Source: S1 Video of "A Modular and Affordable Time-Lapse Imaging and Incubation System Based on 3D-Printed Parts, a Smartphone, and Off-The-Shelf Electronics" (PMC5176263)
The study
The authors build a low-cost system (ATLIS) to turn a simple inverted microscope into a live-cell imaging set-up. A smartphone is held to the eyepiece, a motorised shutter limits light exposure, and warm air is fed into a 3D-printed onstage incubator with a target of 37 °C.

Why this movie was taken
It is a long time-lapse test of the system on an ordinary culture. Human embryonic kidney (HEK) cells, with no treatment described, were seeded in a 6-well plate, left to attach overnight and filmed in HEPES-buffered medium with serum, without added CO2. Transmitted light, no fluorescent marker; single grey-scale panel, seen as a round field through the eyepiece. Nikon TMS microscope, 20X phase objective with 10X eyepiece, Samsung Galaxy S I9000 camera. One image every 5 min for a stated 12 h (the file has 157 frames, slightly more than that implies). No clock or scale bar in the frames.

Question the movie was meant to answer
How do the cells look and behave over many hours in this incubator, and can the phone camera record it?

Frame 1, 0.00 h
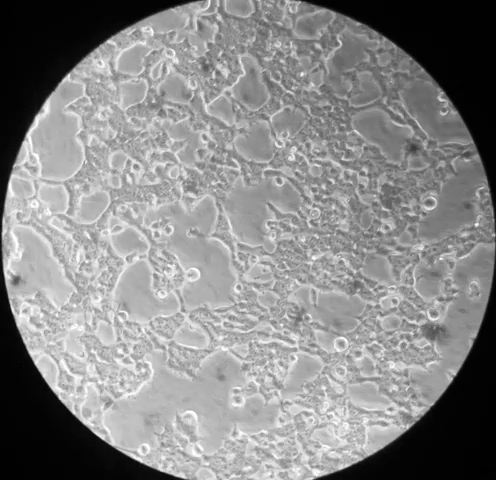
HEK cells are an adherent, immortalised line from human embryonic kidney. They hold on to plastic through integrin-based adhesions and to each other through cadherin junctions; actin protrusions push their margins outward while myosin pulls them in. In HEK cultures generally, cell-to-cell adhesion is strong relative to the grip on the plastic, so cells tend to gather in islands and cords rather than spread evenly.

That balance shows here: after a night of attachment, the cells have joined into a continuous, granular network, enclosing smooth patches of bare plastic. Many gaps have rounded, concave edges with a phase halo, which suggests that the bordering cells are under tension, pulled along their margins like cables. Thin cell bridges separate neighbouring gaps, and some cells stretch into spindles between clusters. Scattered round, bright-rimmed cells sit on the sheet or alone in the gaps; they could be dividing, poorly attached or dying, and one frame cannot separate these.

The culture is therefore attached and well connected but not confluent. With no drug applied, the test is whether warmth and HEPES buffering, in place of CO2, let these cells keep moving, dividing and holding together. Gaps closing would point to spreading and growth; widening gaps or widespread rounding would point to contraction or stress.

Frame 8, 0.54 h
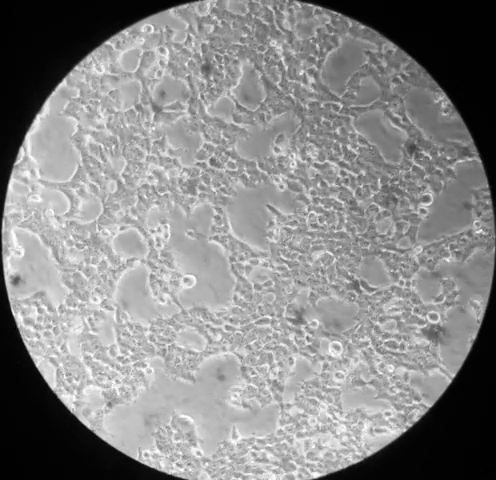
The cells are pushing their free margins into the bare plastic, so the sheet is spreading rather than tearing. Several small gaps have shrunk or nearly filled within half an hour, and neighbouring cells have taken over part of a larger one. Many borders have changed from smooth and taut to irregular. This fits actin-driven protrusion gaining on the myosin tension I proposed earlier, though contraction still shows locally: a thin cell bridge gave way, merging two gaps.

Inside the sheet, cells that blended together now have distinct outlines, giving a cobblestone look, most clearly after about 0.3 h. They may be thickening and pulling in at their edges while margin cells spread, perhaps as they adjust to the incubator after handling; a small focus shift could add to this contrast.

Several isolated round cells stay round, with no clear division. Mitosis can last this long, so their fate remains open. Widespread detachment is absent, arguing against acute stress so far.

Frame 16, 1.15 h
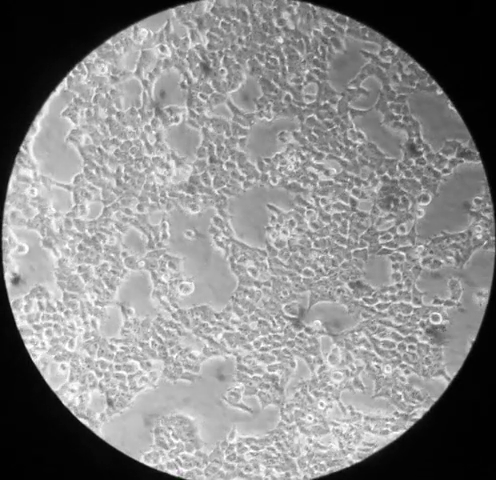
Margin cells are advancing faster than tension pulls them back, so the sheet spreads while it reorganises: bare plastic falls from about 17% to 14% of the field, and cells fill more than twice the area they expose. Cells across most of the culture now show separate, bright-edged outlines, so the cobblestone look has spread well beyond the patches where it began. They have probably become taller and more domed as cortical actomyosin tightens, while their junctions keep them joined; slow focus drift during warming could exaggerate this.

Several small gaps narrow, a curved tongue of cells pushes into one near the upper edge, and the clump jutting into the large lower gap broadens into a cobbled lobe. The larger openings shrink as well, the lower one by about a fifth and the left-central one by about an eighth, as their borders creep inward. Retraction is local, with a few small openings appearing or widening.

One large, smooth round cell becomes irregular at about 0.77 h, then regains a rounder but flatter outline. Blebbing, re-attachment or division could explain this, but I cannot resolve two daughters. Other isolated cells remain round, more than half an hour later, making poor attachment or death somewhat likelier for them.

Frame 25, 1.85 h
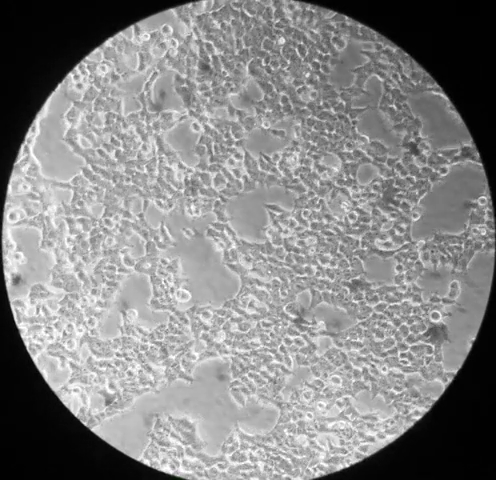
Cells inside the sheet keep shortening and thickening, and their tension is now redistributing the gaps. Cells that were stretched along straight, taut borders have become compact, domed polygons. Sharper focus could account for some of the contrast, but not for the matching tissue movements: a rounded gap opens inside the sheet right of centre from about 1.38 h and persists, probably as neighbouring cells pull apart.

Thin connections fail first. The spindle-like projection into the large lower gap retracts by about 1.38 h. By about 1.54 h, the strip dividing two gaps left of centre has gone, leaving a round cell in the merged space; it probably lost its grip and recoiled. The curved tongue I described as advancing near the upper edge has also withdrawn, so that gain was temporary.

Elsewhere margin cells still advance, narrowing the upper-central gap and the one below centre, whose smooth rim becomes scalloped. The culture is remodelling, without mass detachment or a clearly resolved division.

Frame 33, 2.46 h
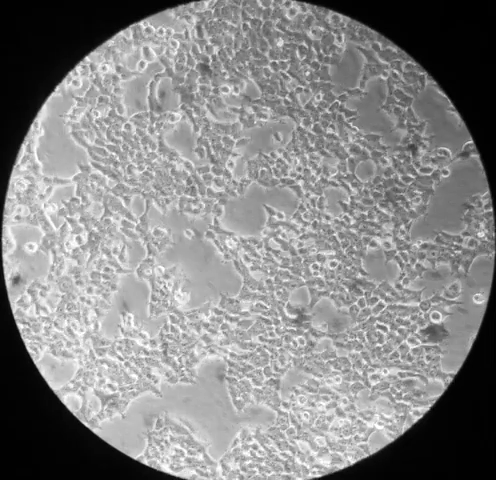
Contraction is still opening the sheet in some places while cells close it in others, so bare plastic is changing hands without a clear net gain. The thin cell bridge between two gaps at upper right narrows, then gives way between about 2.23 and 2.38 h. The gaps merge, probably because a few cells were carrying the pull of both sides. A new opening also forms inside the sheet right of the central gap from about 2.15 h and widens.

The upper-central gap I described as narrowing has lengthened again, leaving a cell or small cluster stranded inside. Nearby, cells largely fill a small rounded gap, while others advance into the right lobe of the large lower gap, reducing it to a pointed inlet.

The large round cell in the left-central gap turns lumpy only by 2.46 h. Blebbing during death or late division could explain this; I cannot resolve daughters. Most cells remain joined and attached.

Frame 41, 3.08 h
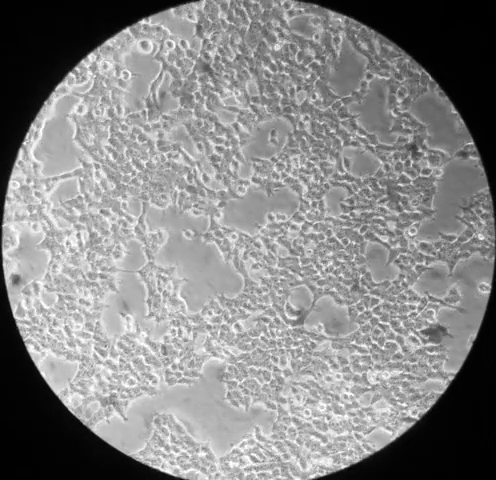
Cells are closing gaps inside the sheet while tension stretches or breaks its thin links, so the culture keeps remodelling without a clear net gain. Closure can be quick: the triangular gap left of the upper-central one holds until about 2.85 h, then cells occupy most of it by 3.08 h. Neighbours also fill the lower tail of the upper-central gap, rounding it around the stranded cell. Spreading and sideways pushing by the sheet could both contribute.

Elsewhere contraction wins. The rounded gap right of centre widens, and cells separating the gaps near the right margin draw apart, leaving thin strands. In the left gap, a link thins to a thread but does not break, probably because adhesions still hold both ends.

Two cells that had been round since the start now flatten. The isolated one near the lower-right margin keeps its smooth rim until about 2.77 h, turns irregular at 2.85 h, and stays in place as a flatter, dimmer body. The bright clump in the left-central gap becomes a rounded bulge joined to the margin by about 2.69 h, then levels off by 3.08 h. Late respreading fits both better than detachment; leaving a prolonged mitosis is possible, but I resolve no daughters.

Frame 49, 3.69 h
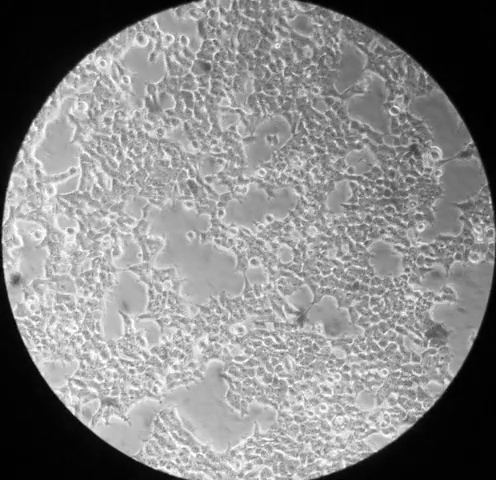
The cells are now building new links as well as losing old ones, and margin advance slightly outweighs contraction in several gaps. A tongue of cells in the large lower gap reaches the opposite margin by about 3.38 h and stays joined, dividing the gap; new cadherin contacts probably stabilise it. Near the right margin, cells push into a long gap, mostly after 3.46 h, pinching it into two lobes. Flattened processes also enter the gap above.

Tension still pulls elsewhere. A wedge-shaped projection in the gap right of centre withdraws by 3.15 h, leaving a smoother oval. The strand at the upper-right margin stays thin but intact beside rounded cells, while small new openings appear beside the central gap from about 3.38 h. The upper-central gap lengthens again, so its earlier filling was temporary.

The thread in the left gap did not simply hold: neighbouring cells thicken the link and narrow the space above it. No division is resolved.

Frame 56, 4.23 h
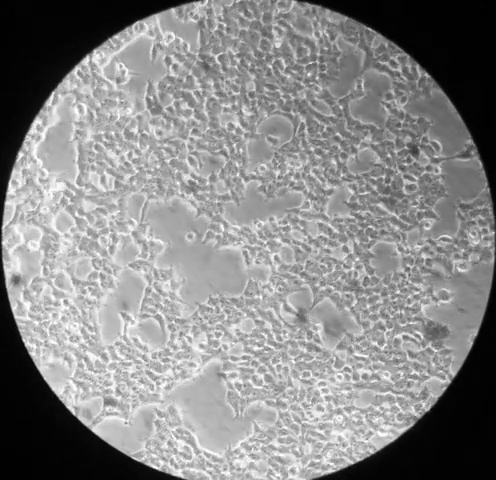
Cells are redistributing bare plastic quickly, and tension now opens new space about as fast as neighbours fill it. Below the link in the left gap, cells close the small pocket by about 4.08 h. The link I described as thickening no longer stands apart, probably absorbed into the margin, while the gap's inner border straightens as if pulled taut.

Nearby, the sheet parts: a faint thin patch beside the left-central gap becomes a clear opening from about 4.00 h, leaving only a narrow, stretched strand between them. Cells also draw back from the upper-left gap, mostly between 3.85 and 4.00 h, leaving a bright clump inside it. On the other side of the left-central gap, the partition to a small pocket gives way by about 4.15 h.

Protrusion still wins elsewhere: margin cells narrow the central gap and part of the long right-hand gap. The strand at the right margin survives, so some links carry sustained load. No division is resolved.

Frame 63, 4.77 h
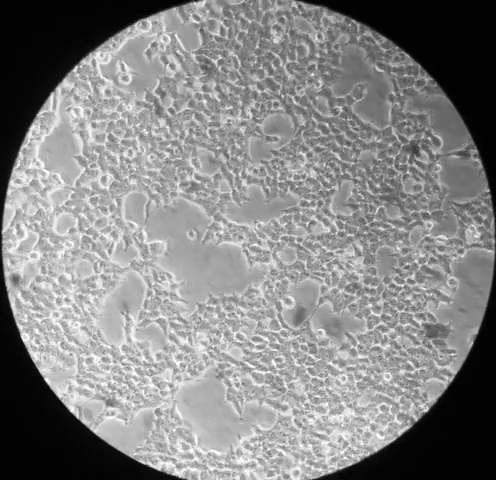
Cells now close several medium-sized gaps inside the sheet, so on the right side advance outpaces local tearing. Neighbours shrink the small rounded gap between the upper-central gap and the right margin steadily, almost filling it by 4.77 h; they also narrow the gap below and to its left, and roughly halve the next one down. Because the margins converge over tens of minutes, crawling and sideways pushing by surrounding cells probably both contribute. Cells also fill the pointed top of the large lower gap and part of the rounded left-hand gap.

Tension still breaks weak links. The cell partition between the two upper-right gaps thins, then fails between 4.46 and 4.62 h, leaving a stub with a rounded tip, as expected if the cells recoil. Below centre, cells retract and enlarge a gap, yet the thin strand beside it holds, as does the right-margin strand. Cells remain joined across most of the culture; no division is resolved.

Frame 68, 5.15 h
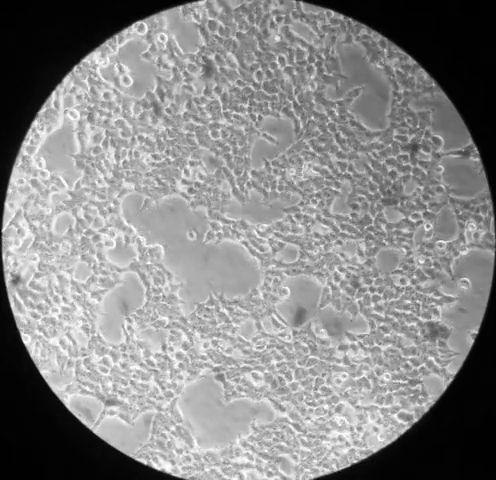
Tension breaks more of the thin links, and the cells on either side then recoil and reshape the merged gaps, while spreading fills smaller openings. The stretched strand beside the left-central gap fails by about 4.92 h, leaving only a short stub. In the upper-central gap, the cells separating its two lobes part by 4.85 h; one elongated remnant persists inside the merged opening, too slender to tell whether it is still attached. Such early, abrupt losses suggest that a few adhesions had been carrying the load. The pointed projection in the large lower gap also withdraws, leaving a smoother margin.

Spreading is slower: cells narrow the upper-left gap around its bright clump, fill most of a small gap left of the upper-central one, and blur the opening beside the left gap. The gap right of centre loses its notch and rounds up by 5.15 h, consistent with contractile margins.

A round cell at the right-hand margin moves out over bare plastic and becomes lumpy; it is probably loosely held, but blebbing or division remain possible.

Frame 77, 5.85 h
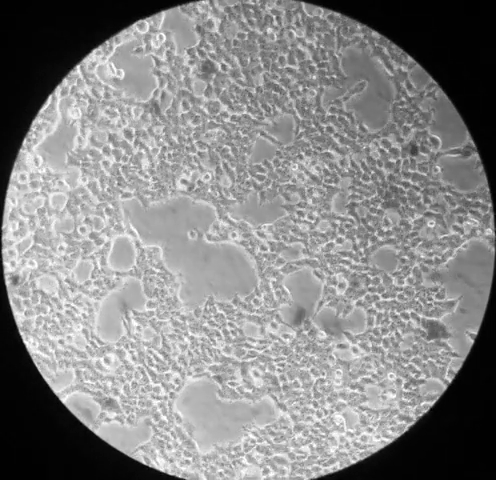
The cells restore one link and close a gap at the right while tension reshapes other margins, so advance and contraction remain closely matched. In the upper-central gap, the slender remnant I could not judge now serves as a bridge: it spans the opening by about 5.54 h and still separates two lobes at 5.85 h, so it probably kept or regained adhesion at both ends. Near the right margin, cells fill a triangular gap mostly between 5.23 and 5.54 h, quickly enough to suggest inward crowding by the sheet as well as crawling.

Contraction shows where the small left gap rounds into a smooth oval, and where a projection withdraws from the left-central gap by about 5.69 h. Beside the large right-hand gap, cells lie in strained-looking rows with pointed tips.

The round cell there moves farther over the plastic and is out of view by 5.62 h. This supports weak attachment; no division is resolved. Several cells round up brightly above the left-central gap, fate unclear.

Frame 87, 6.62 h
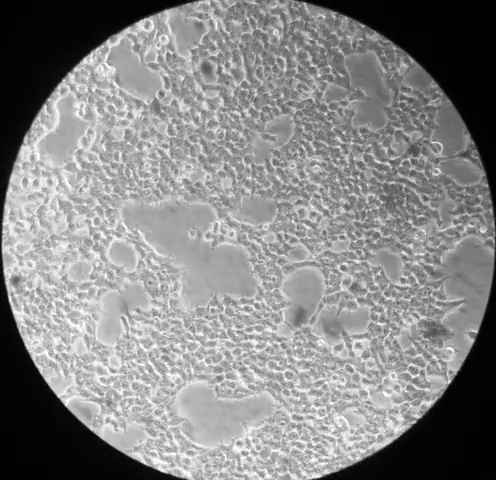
The cells are closing small pockets and shortening large margins, so spreading now slightly outweighs tearing. Along the far-left side, neighbours fill several thin patches by about 6.23 h, and the small oval gap contracts. In the upper-central gap, the slender bridge persists while both lobes shrink, the lower one most, so the link is now being absorbed by converging margins. At upper right, the rounded stub broadens and its neighbours advance to pinch the gap and cut off a side pocket; probably the recoiled cells respread and made new contacts.

Tension still shapes other borders. The gap right of the left-central one loses its jagged end and smooths, while the small gap near the right margin lengthens into a pointed tail.

The bright rounded cells above the left-central gap lose their brightness by 6.62 h and leave no hole, so respreading is likelier than death, though detachment with rapid filling is possible. Others round up on that gap's right margin; no division is resolved.

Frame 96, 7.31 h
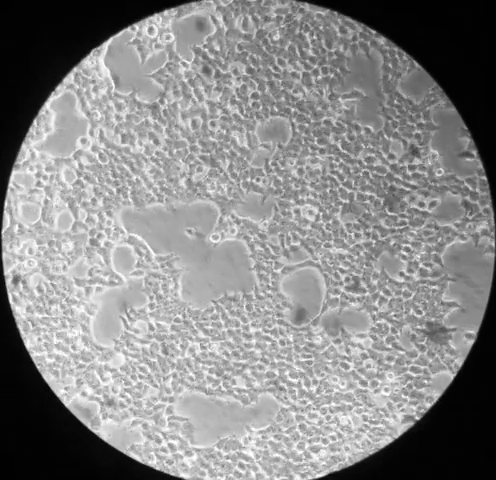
Contraction regains ground at both sides of the culture, while cells keep crowding into other gaps. At the right margin, the strand that had spanned two gaps for hours thins and gives way between about 7.00 and 7.08 h. The gaps merge and its ends pull back, as expected if it was carrying tension through few adhesions.

Among the far-left cells, several rounded openings appear from about 6.92 h and are clear by 7.08 h, so the filling I described there was not secure; neighbours probably pull apart where they grip the plastic weakly. The lower-left border of the left-central gap tightens into a smooth arc, and the small right-hand gap with the pointed tail widens into an oval by 7.23 h. In the large right-hand gap, the pointed cell tips shorten into blunt lobes, as expected if the cells release and recoil.

Elsewhere cells push down into the large lower gap and narrow the upper-right one. In the upper-central gap the lower lobe shrinks, but the upper one rounds out, correcting my view that both margins were converging. The lone round cell in the left-central gap becomes irregular from about 6.92 h; spreading or death could explain this. No division is resolved.

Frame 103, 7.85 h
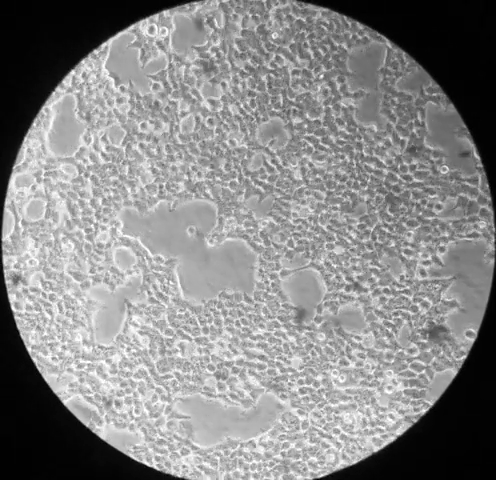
Spreading now regains the lead in the medium and small gaps, while tension opens new pockets elsewhere. Cells fill most of the oval gap near the right margin, largely by 7.54 h, so its widening was brief. They also push blunt tongues into the small gap below the upper-central one, shrink that gap's lower lobe, and occupy part of both gaps right of the left-central one. There a smooth, cable-like rim becomes uneven, as expected if protrusion is overcoming the contractile edge.

At far left, neighbours close one recent opening by about 7.69 h and tighten another into a smaller oval. Yet cells part beside the left gap from about 7.54 h, leaving a polygonal hole that persists, with smaller openings nearby later.

The lone cell in the left-central gap compacts into a small round body instead of spreading, making death or weak attachment likelier. A round cell on that gap's margin disappears between 7.54 and 7.69 h; flattening into the margin or detachment could explain it. No division is resolved.

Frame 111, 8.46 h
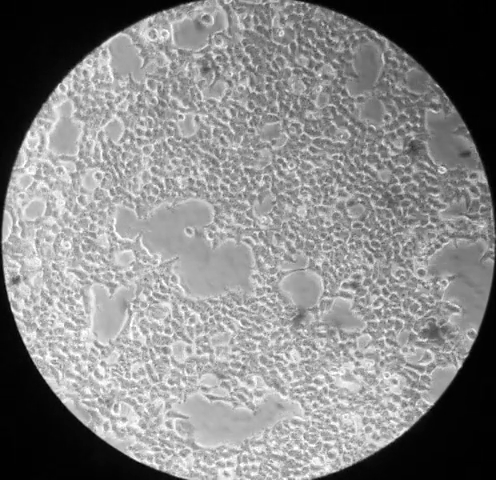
The cells are closing off narrow necks and side pockets faster than tension tears open other margins: they fill about twice the area they expose, and bare plastic falls from nearly 11% to about 9% of the field. In the upper-right gap, opposing margins meet between the two lobes, and by 8.46 h a bridge of joined cells divides them. Cells also fill most of the small gap between there and the upper-left group, absorb the upper-left side pocket by about 8.2 h, and shrink the small oval beside the left-central gap. The left-central gap itself loses about an eighth of its area.

Contraction still shows farther right. Below the strand-capped rounded gap, cells line up in parallel, strained-looking rows; the neighbouring gap then breaks upward by 8.38 h. My earlier sign of protrusion winning there was therefore temporary. Cells also retreat from part of the large right-hand gap, mostly after 8.23 h, while the large lower gap lengthens into a point.

A taut row of cells now runs between the left and left-central gaps, probably carrying load across the sheet. The capping strand still holds, and the lone compact cell persists in the left-central gap. No division is resolved.

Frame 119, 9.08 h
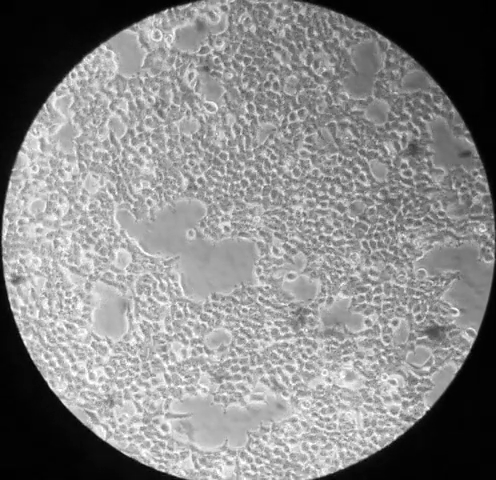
The cells are filling several medium gaps faster than new tears appear, while contraction straightens the border of the largest opening. In the far upper-left gap, neighbours pinch it into two lobes by about 8.69 h, then crowd into both until little plastic remains. The strand capping the rounded gap right of centre lasts to about 8.77 h, then is lost as a distinct link while cells, one of them round, fill in from above. It probably slackened or was absorbed as the gap shrank, since the gap did not spring open.

In the left-central gap, the cell projection at the neck withdraws and the lower-left border becomes one smooth arc by 9.00 h, consistent with contractile tension. The taut row I described there no longer stands out by 9.08 h, so its load was released or redistributed.

New openings appear near the upper-central gap from about 8.54 h and inside the right half from about 8.69 h. The upper-right bridge holds; no division is resolved.

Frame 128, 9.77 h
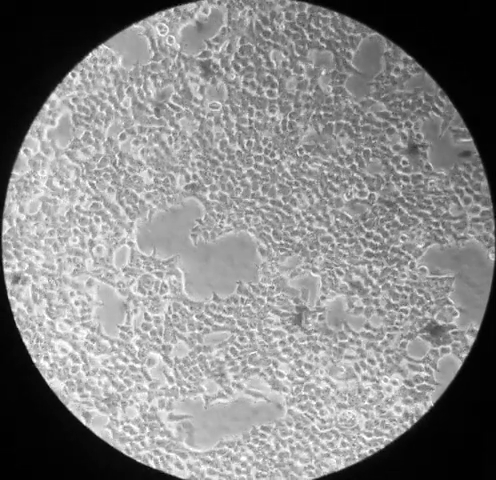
The cells are filling the largest opening from its tapered end, where margins lie closest, and this spreading slightly outweighs new tearing. They fill the narrow left arm of the left-central gap steadily, leaving a blunt, scalloped border by about 9.69 h. The smooth arc there has broken up, as expected if protrusion overcomes a contractile edge. Cells also reach the lone compact cell at the neck by 9.54 h and incorporate or cover it, so my leaning toward death is less secure. Nearby, the left gap narrows.

Cells at upper right fill the lower gap and pinch the upper one.

Contraction continues elsewhere. The far upper-left gap reopens by about 9.69 h, so its filling was temporary; a polygonal pocket widens between the left and left-central gaps, and the large lower gap's border straightens.

Near the top, the smaller of two round neighbours is lumpy and dim until about 9.38 h, then smooth and bright again by 9.54 h. Both were present before this interval and they differ clearly in size, so a fresh division is not the explanation; reversible blebbing or changing attachment is likelier.

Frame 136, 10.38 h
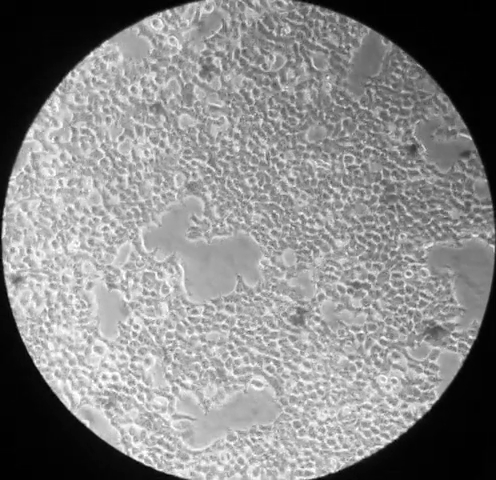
Margin cells keep spreading into the largest opening, while tension opens space elsewhere, with a slight net gain for coverage. In the left-central gap, cells press down along the upper-left border, turning it scalloped and shrinking that lobe, while a pointed projection enters the lower-right rim. Cells also fill much of both gaps to its lower right, crowd the two gaps at the upper left, and squeeze the widening polygonal pocket I noted into a slanted slit, so that widening was temporary.

Contraction shows at upper right, where the pinch smooths by about 10.08 h, leaving one elongated gap; the opposing cells probably failed to form stable contacts and were pulled back. A pocket clears at the lower-left margin by about 10.31 h. In the large lower gap, cells retreat from the upper-right border as others push a tongue into its left end.

The two round cells near the top now sit farther apart and keep their unequal sizes, so they behave as separate neighbours rather than sister cells. No division is resolved.

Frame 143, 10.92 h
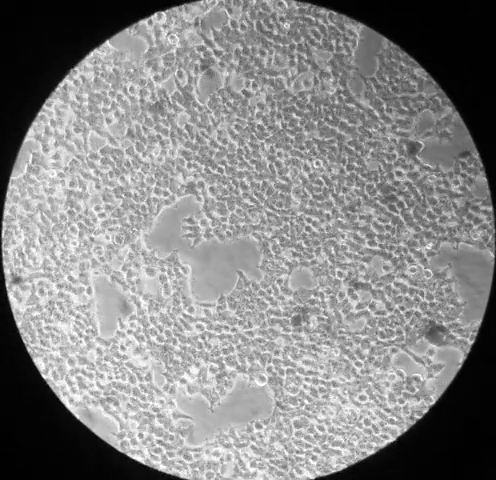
Cells are pulled back sharply from one border, but neighbours fill more space than tension exposes, so coverage still rises slightly. Cells withdraw from the left gap, mostly between 10.54 and 10.77 h, enlarging it by about a fifth and changing it from a narrow notch to a broad triangle with a straight, taut edge. The scalloped upper-left border of the left-central gap smooths into an arc, as expected if myosin tension overcomes the protrusion I described there. New openings clear above the sheet's centre, near the top, and at the lower-right margin by about 10.77 h, probably where grip on the plastic was weak.

Against this, the left-central gap still loses about a tenth of its area. Cells fill the slanted slit and most of one gap below centre, while its neighbour rounds into an oval by 10.62 h. In both upper-right gaps, they build partitions that cut off a lobe, so the contacts that failed earlier may be re-forming.

At the large lower gap, an elongated margin cell rounds up by about 10.7 h and stays round, as a cell entering mitosis would, though loss of grip would look the same. Beside the large right-hand gap, two round cells come to touch; they start apart, so they are not newly divided sisters.

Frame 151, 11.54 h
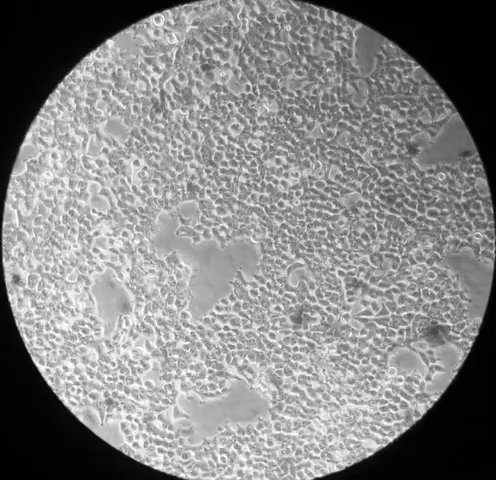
Margin cells keep the lead, crowding into the larger gaps, while the sheet parts at new weak spots. In the left-central gap, cells press in along the upper-left border from about 11.15 h and nearly cut off a small pocket by 11.54 h. Its lower-right margin also advances, but cells retreat at the bottom, so the rounded base becomes a tapered point by 11.31 h: the gap is partly shifting, not only closing. Cells also fill most of the upper-central gap by 11.23 h and reduce the oval below centre to a crescent.

Tension shows where the projection dividing the large lower gap blunts by 11.23 h, and where polygonal openings appear at upper left and right of centre. The left gap loses its straight edge, suggesting relaxed load there. At upper right, the partition is absorbed as its side lobe fills, rather than surviving as a stable bridge.

The two touching round cells beside the right-hand gap remain adjacent but dimmer, probably respreading. The round cell at the lower gap's margin stays smooth until 11.38 h, then turns irregular at 11.46 h and granular by 11.54 h, without leaving a hole. After about 0.7 h of rounding, this could be mitotic exit; respreading or death would look similar, and I resolve no daughters yet.

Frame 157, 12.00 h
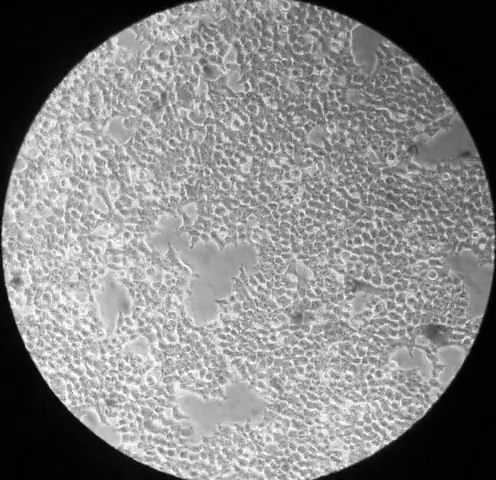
Margin cells end the recording still spreading, closing some gaps while tension shifts others. In the left-central gap, they squeeze the nearly isolated pocket to a remnant and push projections into the neck by 12.00 h. The tapered base I described did not last: it broadens into a rounded lobe as its border withdraws, while a small cell projection enters from the right. Neighbours fill most of the rounded gap at far left, mainly after 11.85 h, and narrow the left gap. At lower right, a thin process grows into the rounded gap from about 11.77 h and nearly divides it, probably seeking contact with the opposite margin.

Tension still opens pockets, one beside the left gap from about 11.69 h and another right of centre that clears and then partly refills. One of the two touching round cells no longer stands out, probably flattened. Where the lower gap's round cell turned granular, two adjoining bright-edged bodies, one smaller, lie from about 11.62 h; they could be daughters, but an uncovered neighbour is possible.

Over 12 h, the culture has stayed largely attached, joined and motile, which argues against severe stress. Bare plastic is down to about 5% of the field without full confluence. Resolvable cell bodies are about a quarter more numerous than at 3 h, so cell number in view has probably risen.

